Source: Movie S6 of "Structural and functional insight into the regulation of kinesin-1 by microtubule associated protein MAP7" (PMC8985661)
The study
The authors use cryo-electron microscopy and single-molecule fluorescence imaging of purified proteins to ask how the microtubule-associated protein MAP7 binds microtubules and affects the motor kinesin-1. There are no cells in this assay.

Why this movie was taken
The text cites Movies S5 and S6 for tests in which the kinesin-MAP7 interaction is disrupted, by shortening either the motor (K490, residues 1-490, lacking the MAP7-binding region) or MAP7. The labels here say only "MAP7", so this is probably K490 with full-length MAP7, but the caption does not confirm it. Three side-by-side panels, left to right: no MAP7, 50 nM MAP7, 100 nM MAP7. The white spots on black are presumably fluorescently labelled kinesin; no separate microtubule colour is indicated. Printed clock 0 to 99 s over 500 frames (about 0.2 s per frame). Scale bar 16 µm.

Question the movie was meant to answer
Does the number or movement of kinesin spots along microtubules differ between the MAP7 concentrations when the motor and MAP7 cannot interact normally?

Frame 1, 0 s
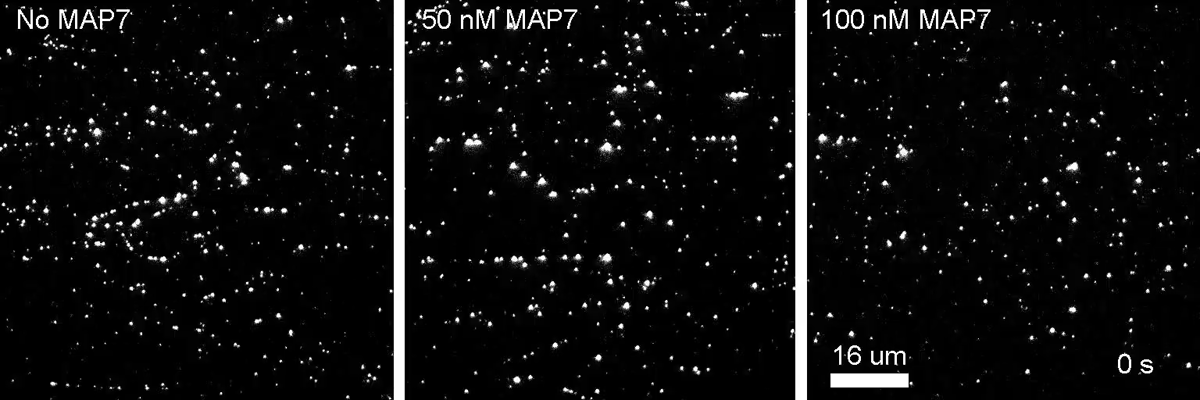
Kinesin-1 is a two-headed motor that uses ATP to step about 8 nm at a time toward the microtubule plus end, with at least one head holding tubulin while the other advances. MAP7 lies along the same lattice. Other work shows that it can recruit kinesin-1 by binding the motor's stalk, yet its microtubule-binding domain can also obstruct the sites where kinesin heads land. If this is K490, which lacks the stalk region that MAP7 binds, the tethering is lost and any obstruction should stand alone: more MAP7 should mean fewer landings and perhaps impaired walking.

At the start, kinesin already occupies microtubules without MAP7, where many spots line up in straight or bent rows that reveal the otherwise unseen tracks. At 50 nM MAP7, motors still form rows, including a long horizontal one, but several spots are much brighter, probably several motors closer together than the microscope can resolve, or aggregates. At 100 nM, rows are scarce and most spots look scattered, as expected if MAP7 blocks landing, though fewer microtubules in this field could look similar. Isolated spots may be motors stuck to the glass. One frame cannot separate walking motors from stationary ones; displacement along the rows will.

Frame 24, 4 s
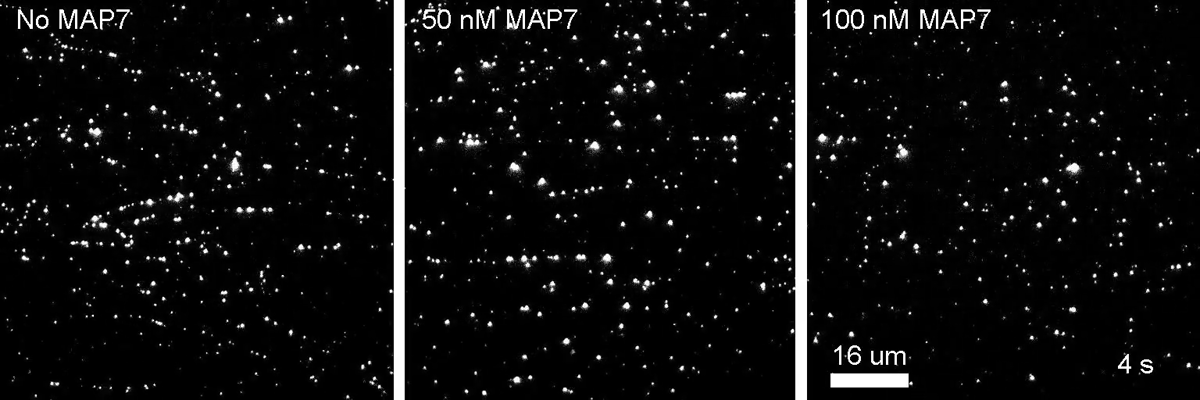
Kinesin now shows directed movement in all three fields, so many of these motors are walking rather than only sitting on tubulin. At 50 nM MAP7, one bright spot moves steadily along its track by about 2.5 µm in 4-5 s, or 0.55 µm/s, within the usual range for kinesin-1. Two neighbouring spots on a slanting track also close together as one of them brightens, probably motors gathering. MAP7 at this dose therefore does not abolish stepping, although the brightest spots may be clusters whose many heads help them stay attached.

Without MAP7, the V-shaped group of rows is the busiest place: motors redistribute along its arms, and a row near its bend fills in. Part of the curved path seems to change too, so a loosely attached microtubule may also be shifting under its motors.

At 100 nM, most bright spots stay put and may be glass-bound, but about twenty spots already shift steadily by about 1-2 µm along short tracks, at roughly 0.3 µm/s. Stepping therefore survives this dose, in fewer motors and more slowly, consistent with MAP7 limiting productive landings and also impeding walking.

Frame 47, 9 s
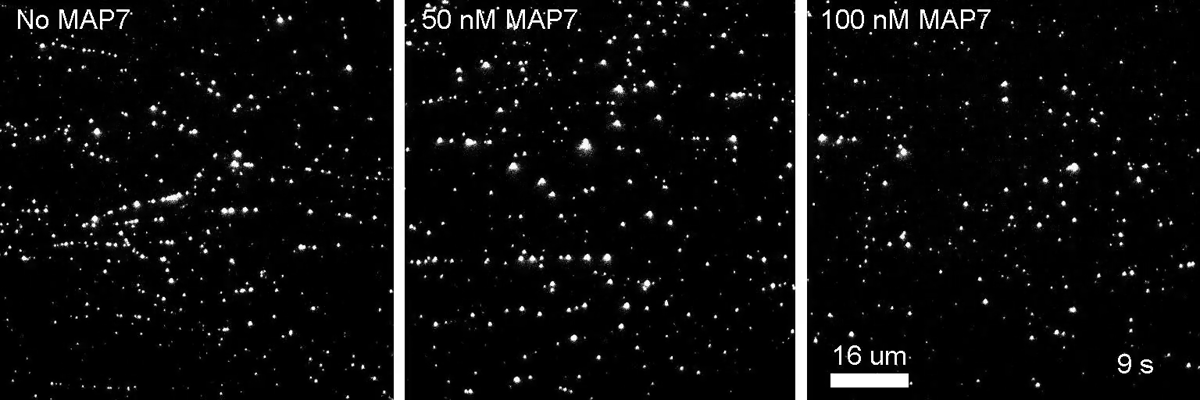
Kinesin redistributes most visibly without MAP7. On the upper arm of the V, a compact bright group becomes a short, nearly continuous line over 5 s. This suggests motors are arriving behind slower or stalled ones, although several walkers spreading out would look similar. Below the bend, a curved row lengthens from about 3 to 7 µm and changes shape, which supports the earlier idea that a loose microtubule is shifting; walking motors may also contribute. Faint rows appear elsewhere, either fresh landings or filaments settling onto the glass.

At 50 nM MAP7, the tracked bright spot continues in the same direction but covers only about 2 µm in 5 s (0.4 µm/s). It also brightens, so it may be gathering motors. New rows still form, so this dose does not shut out kinesin. A short curved row clears within about 2-3 s, mainly because its motors walk one way and merge with fixed bright spots on the same track, while one dims and disappears, probably by detaching.

At 100 nM, nearly all bright spots stay put, but some twenty mostly dimmer ones keep stepping at about 0.3 µm/s, so motors are sparse and slow there rather than excluded.

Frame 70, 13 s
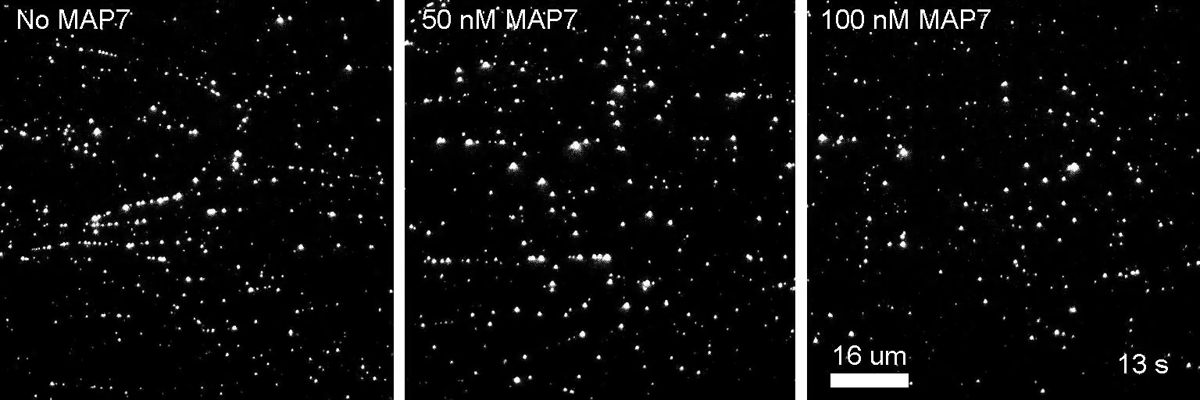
Kinesin is walking along fixed tracks and queuing where something stops it. Without MAP7, a bright spot on the V's upper arm travels about 2.2 µm toward the bend in 4 s (0.55 µm/s). The dense line behind it opens into separate spots while its far tip stays still, so walkers spreading away now fits better than my earlier suggestion of motors arriving behind stalled ones. On the curved row, motors go the other way: the end near the bend empties as they close on a stationary spot. Walking along an unmoving curve explains this better than a drifting filament. Opposite directions imply differently oriented microtubule plus ends.

At 50 nM MAP7, motors on the long row similarly close up against a stationary end spot, perhaps at a plus end or roadblock, and the tracked bright spot advances at about 0.45 µm/s. MAP7 here thus still permits walking, at a somewhat lower pace.

At 100 nM, a short faint row emerges and about twenty spots walk at roughly 0.3 µm/s, so neither landing nor stepping is fully blocked, but most bright spots remain static.

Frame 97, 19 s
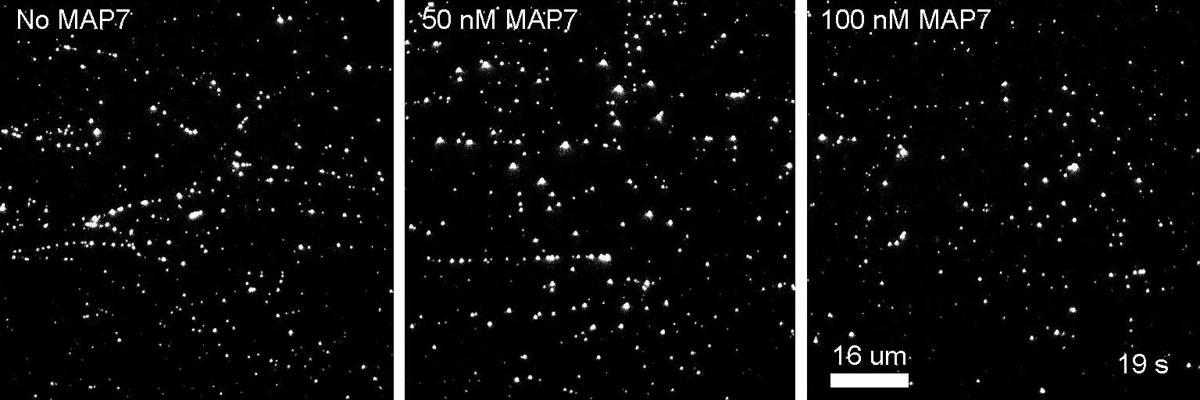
Kinesin keeps walking without MAP7, and queues build where its tracks end or are obstructed. On the V's upper arm, two bright spots advance 2.8-3 µm toward the bend in 6 s (about 0.5 µm/s), passing away from a spot that never moves, while the cluster at the bend grows. Beside the V, a bright spot moves at a similar pace and a fainter follower, at about 0.8 µm/s, catches up until the two overlap. Larger motor clusters may move more slowly, or the leader may have met an obstacle. I treated the tracks as fixed too readily: a row below the bend swings down onto the curved row, so at least one filament is loose.

At 50 nM MAP7, the tracked spot covers about 2.3 µm (0.4 µm/s). Motors on the long row move toward its bright end while fainter spots fill in behind, so landing and stepping both continue.

At 100 nM, most bright spots remain static, and the twenty or so that walk do so at only about 0.25 µm/s on a handful of tracks.

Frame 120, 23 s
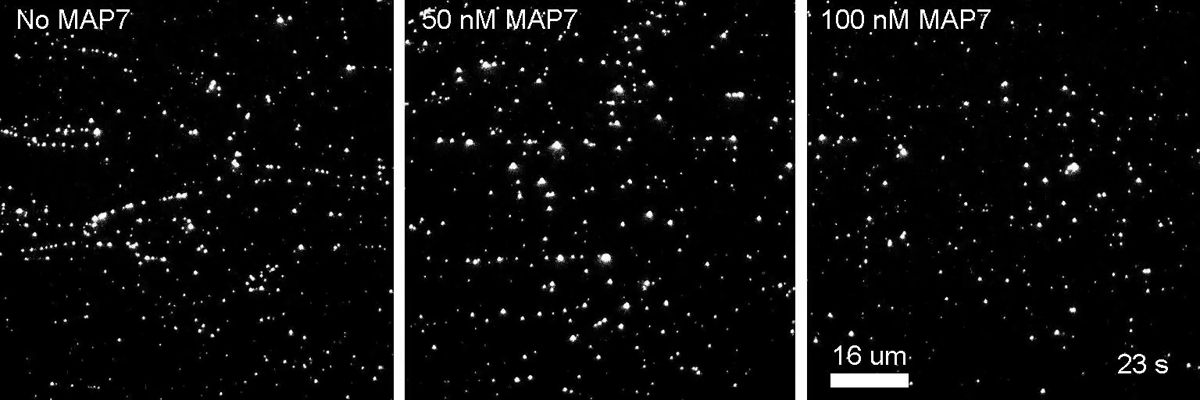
Walking kinesins are piling up at fixed points, and some then leave. Without MAP7, a spot on the V's upper arm covers about 3 µm toward the bend (0.6-0.7 µm/s), and two bright spots ahead of it fuse and close on the bend cluster. Behind the spot that never moves, trailing motors draw into a tight line, so that spot probably acts as a roadblock, though the walker had already passed beyond it. Accumulation is not permanent: spots lining the bend's lower side thin out, probably by detaching. Beside the V, the merged pair stops advancing, swivels and breaks into dimmer spots, as expected if it sits on a loose filament end, and the hooked row below the bend also shifts again.

At 50 nM MAP7, motors on the long row compact into one bright end spot while its far end empties, so arrival there outpaces fresh landing. The tracked cluster continues at about 0.4 µm/s.

At 100 nM, a close pair merges and shifts about 1 µm along a track that other spots have also been walking, so this too is probably stepping; about twenty spots move this way at roughly 0.25 µm/s, while most bright ones stay put.

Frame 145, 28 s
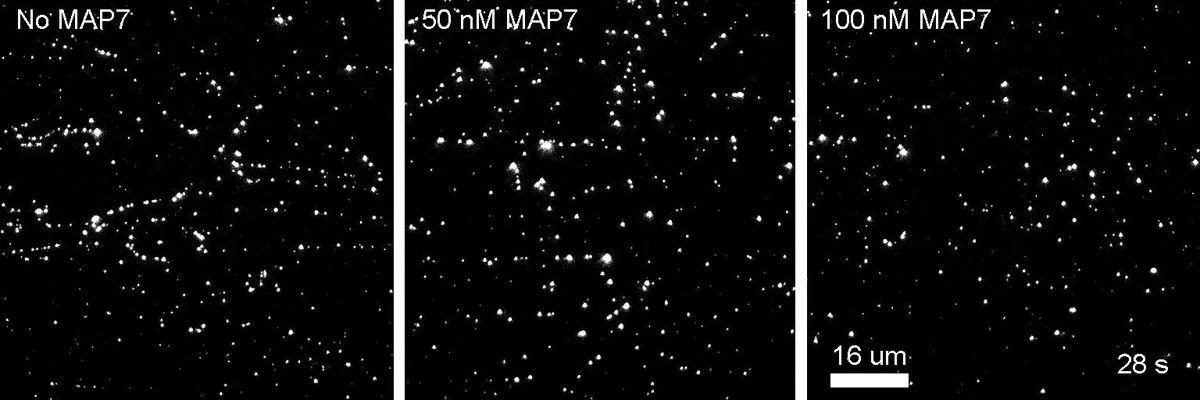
Kinesin at 100 nM MAP7 walks slowly but persistently. One spot toward the lower right of that field advances steadily in one direction by about 1.6 µm in 5 s (0.3 µm/s), and it is one of more than a dozen moving spots, most at 0.2-0.3 µm/s. MAP7 at this dose therefore slows and thins the traffic without abolishing it. The brightest cluster also breaks into separate spots within about 3 s, probably through detachment or dispersal of its motors. Few long rows form, which still suggests sparse landing.

At 50 nM MAP7, the tracked cluster keeps its 0.4-0.5 µm/s pace. Other spots on the same apparent line walk the opposite way at about 0.5 µm/s, so two microtubules of opposite polarity probably overlap there. Other rows fill in near the top of the field, so motors continue to land on available tracks.

Without MAP7, the fused pair on the V's upper arm reaches the bend cluster, while other walkers spread out along the arm behind it. Below the bend, the hooked row opens into a C, and farther along the field another row bows sideways. Because whole rows change shape together, these filaments are probably only partly anchored, perhaps moved by flow or by glass-bound motors.

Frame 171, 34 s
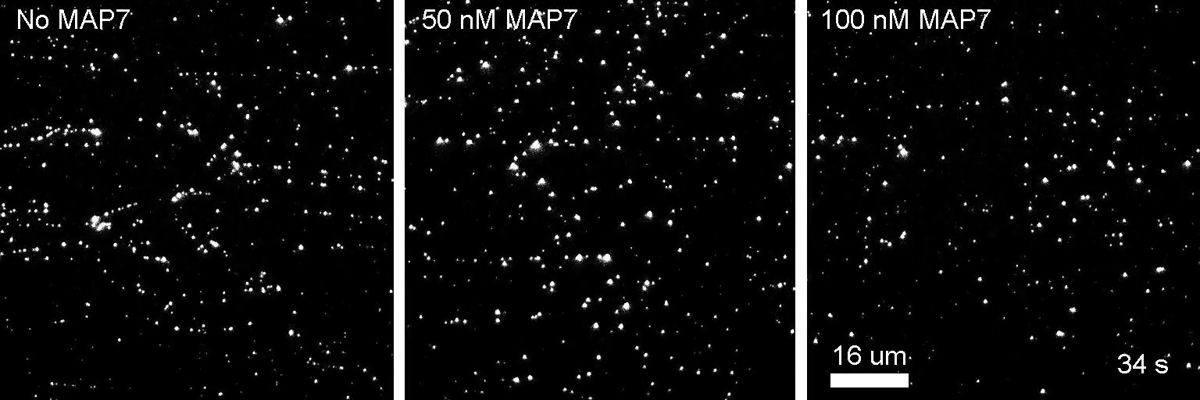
Kinesin traffic without MAP7 is being held at a block on the V's upper arm. The train already past the stationary bright group walks on toward the bend at about 0.7 µm/s. The stretch behind it empties to roughly 8 µm while spots line up on the upstream side of the group. This strengthens the roadblock reading, though a track ending there would look the same. The bend cluster keeps growing, so arrivals outpace departures. A long straight row appears near the top of the field, showing continued landing, and the C-shaped row flattens and largely disappears, as a loose filament would.

At 50 nM MAP7, the tracked cluster advances about 2 µm (0.4 µm/s), and a spot on the long row closes on its bright end.

At 100 nM, the lower-right walker slows to about 0.2 µm/s, and a second spot brightens and shifts about 2 µm, probably walking. Most bright spots remain static, with about twenty slow walkers among them.

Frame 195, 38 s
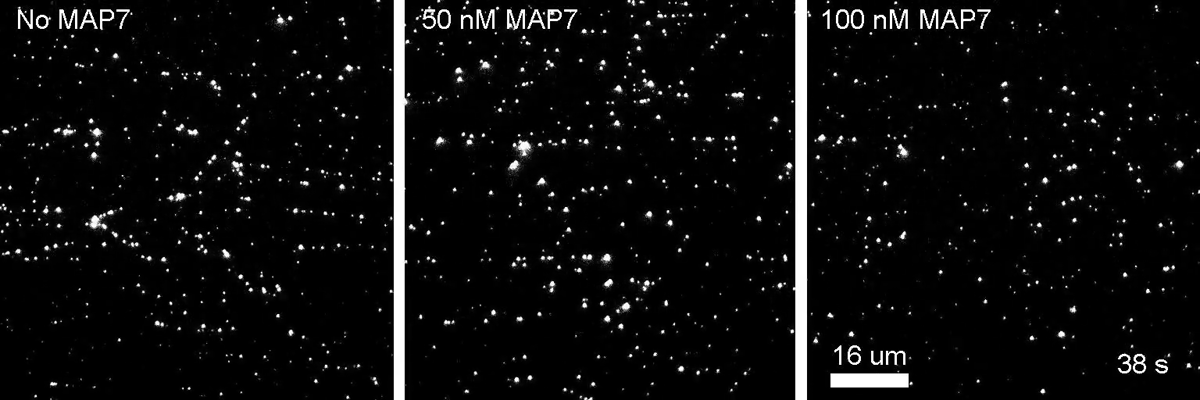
Without MAP7, kinesin on the V's upper arm is being cut off from the bend. The last motors of the train walk on at about 0.75 µm/s and pack against the bend, yet none visibly cross from the bright group, so the gap widens to about 11-12 µm. The group also pivots and flattens, so a loose track end now seems as likely as a roadblock.

At the bend, the lower part of the cluster spreads into a line along the lower arm, either motors leaving on another track or a slack filament straightening. Farther up the field, motors converging on a bright end spot stall about 6 µm short of it, while those ahead disappear into the end or detach.

At 50 nM MAP7, the tracked cluster advances about 2.5 µm (0.6 µm/s) and brightens as it nears a neighbouring cluster.

At 100 nM, one spot near the right edge walks steadily at about 0.4 µm/s; most others stay put, so visible walking remains sparse.

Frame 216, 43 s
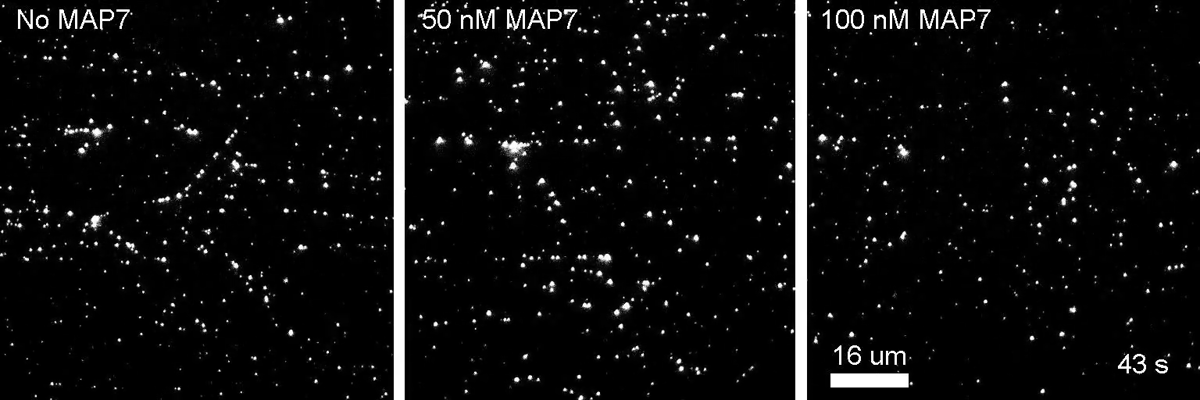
Kinesin at 50 nM MAP7 keeps stepping, and its brightest cluster now proves to be a composite. As that cluster moves about 2 µm along its row (0.4-0.5 µm/s), it opens into at least three bright spots and then partly closes up again, supporting a group of motors or small aggregates rather than one unit. Below it, a spot on a slanting track walks at about 0.65 µm/s toward bright neighbours that stay fixed, and dims as it nears the first of them, perhaps losing motors.

Without MAP7, the bright group on the V's upper arm loosens into a long beaded line whose leading spots advance about 2-3.5 µm toward the bend. The barrier may therefore have been temporary, not a fixed roadblock. The gap remains, and the bend cluster dims, probably because departures now exceed arrivals.

At 100 nM, the walker near the right edge continues at about 0.3 µm/s, while most spots remain static.

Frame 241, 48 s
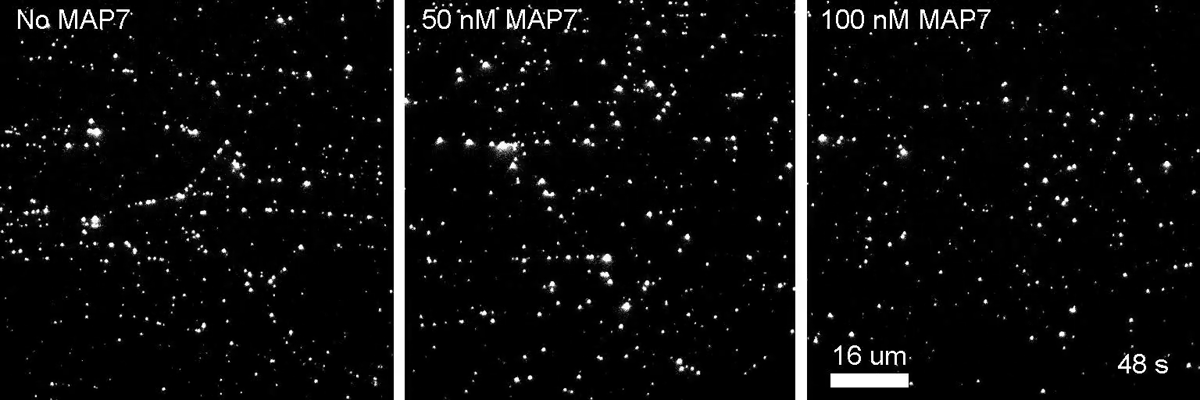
Kinesin at 50 nM MAP7 shows that an immobile neighbour need not end a run. On the slanting track, a walker closes on a fixed spot at roughly 0.6 µm/s, overlaps it, and then a spot emerges about 1.3 µm beyond while another remains. It may have bypassed the obstacle, though displacing a stalled motor would look the same. The tracked cluster continues at 0.4-0.5 µm/s, while spots behind it on the same apparent line again walk the opposite way, fitting two microtubules of opposite polarity.

Without MAP7, the beaded line released from the upper-arm group walks on into the gap. Its foremost spots advance about 3.5-4.5 µm in 5 s (0.7-0.9 µm/s), an ordinary walking pace, and a few isolated spots nearer the bend hold still, probably fresh landings. The outer lower arm folds into a compact hook, implying a slack track there.

At 100 nM, the walker near the right edge keeps going at 0.3 µm/s; most spots remain static.

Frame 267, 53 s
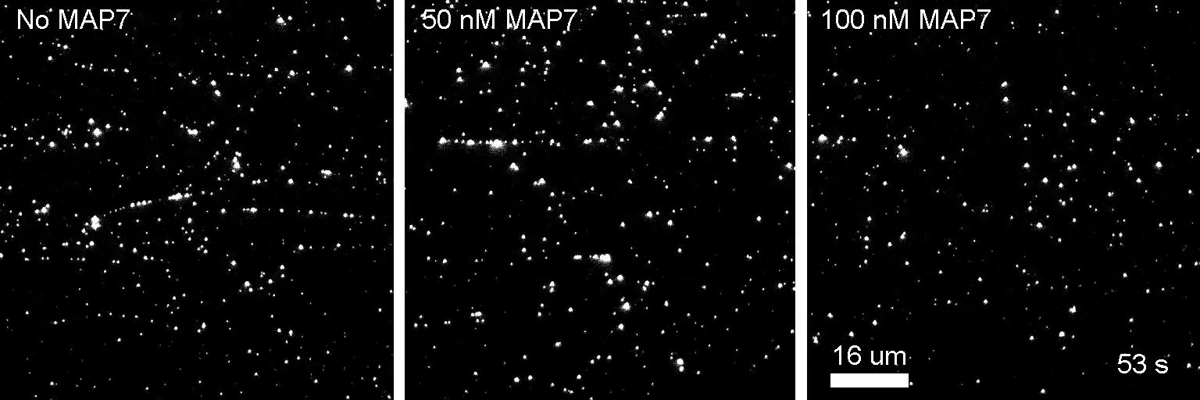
Kinesin at 50 nM MAP7 is both queuing and getting past immobile neighbours. On the slanting track, the same walker now reaches a second bright fixed spot at about 0.5 µm/s, overlaps it and emerges on its far side while the fixed spot remains. This second passage makes bypass more likely, perhaps by another protofilament or an adjacent microtubule. In the row below, a trailing motor (about 0.7 µm/s) catches a slower one (0.4 µm/s) as the row packs behind its stationary bright end. The tracked cluster's brightest part advances about 1 µm, then stalls at about 50 s, while fainter spots fill the track ahead, as if individual motors walk out of a clogged group. A bright spot farther ahead, immobile until now, starts to move back toward the cluster at about 51 s (0.3 µm/s), so motors there have probably engaged the oppositely oriented microtubule.

Without MAP7, the beaded line now reaches the bend, and motors bunch midway along the arm as its upper part thins.

At 100 nM, the right-edge walker continues at 0.3-0.4 µm/s; most spots remain static.

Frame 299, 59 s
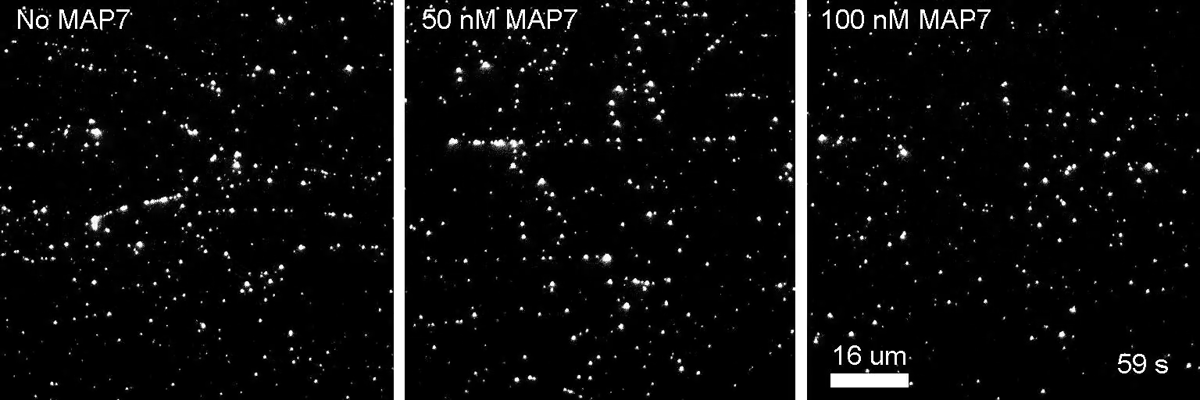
Kinesin at 50 nM MAP7 is reversing direction. The composite cluster, which had walked one way for about 50 s, stays put until about 57 s; then its main part starts back along its own path, covering roughly 0.6 µm by 59 s, while some spots remain at the turning point. The formerly fixed spot beyond it walks the same way, about 2 µm in 6 s (0.35 µm/s). Because kinesin-1 steps only toward plus ends, these motors have probably transferred to an overlapping microtubule of opposite polarity; sliding of their own filament would also carry them, though the spots move at different speeds. A lower row compresses into its bright end spot, whereas an elongated group near the right edge separates into a spaced line, as independently stepping motors would.

Without MAP7, kinesin walks as a train and jams at its front. The bunch midway along the V's upper arm moves about 5 µm toward the bend in 6 s (0.8 µm/s) and stretches into a beaded line. Ahead of it, another train compacts into one bright spot: its rear advances about 5 µm, its front less than 2 µm. The bend cluster elongates and brightens, so arrivals again seem to exceed departures, and crowding probably slows the motors nearest the bend.

At 100 nM, the right-edge walker continues at about 0.35 µm/s; most bright spots remain static.

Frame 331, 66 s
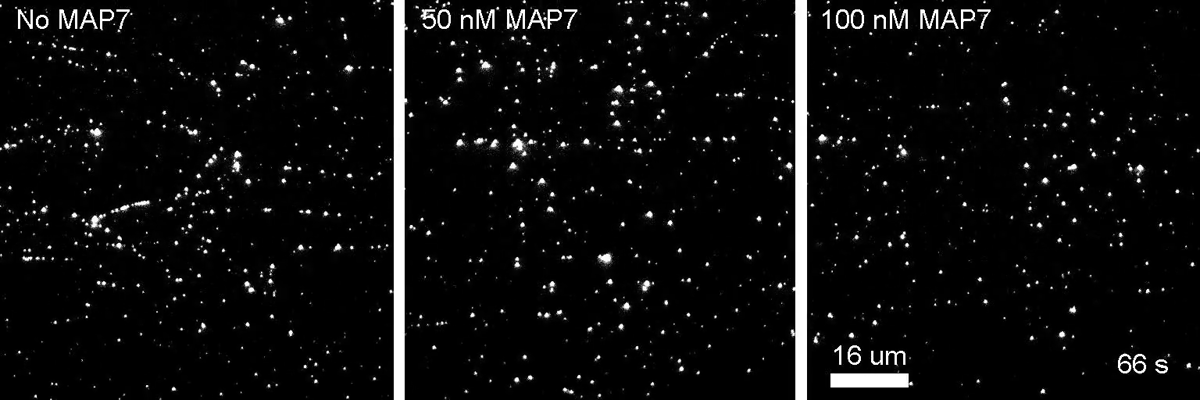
Kinesin without MAP7 is jamming along the V's upper arm. The train's rear keeps a steady 0.7 µm/s, about 4.6 µm in 6 s, while its front advances only about 1.5 µm (0.2 µm/s), leaving a dense line about 11 µm long running into the bend. A slow front and a normal rear suggest that motors at the bend block those behind them, without yet slowing the last to arrive. The bend cluster itself shrinks as the lower hook opens into a beaded row; motors may be leaving along it, or the slack filament may be settling onto the glass.

At 50 nM MAP7, the composite cluster walks back the way it came, covering nearly 4 µm in 6 s (0.6 µm/s). It slows only briefly where its track appears to cross a vertical row, so an intersecting microtubule delays it little. The trailing bright spot follows more slowly (about 0.25 µm/s), while spots occupy the track ahead. Two lower groups compact into their end spots.

At 100 nM, the right-edge walker continues at about 0.3 µm/s and a short faint row appears, but most bright spots remain static, so productive landing still looks sparse.

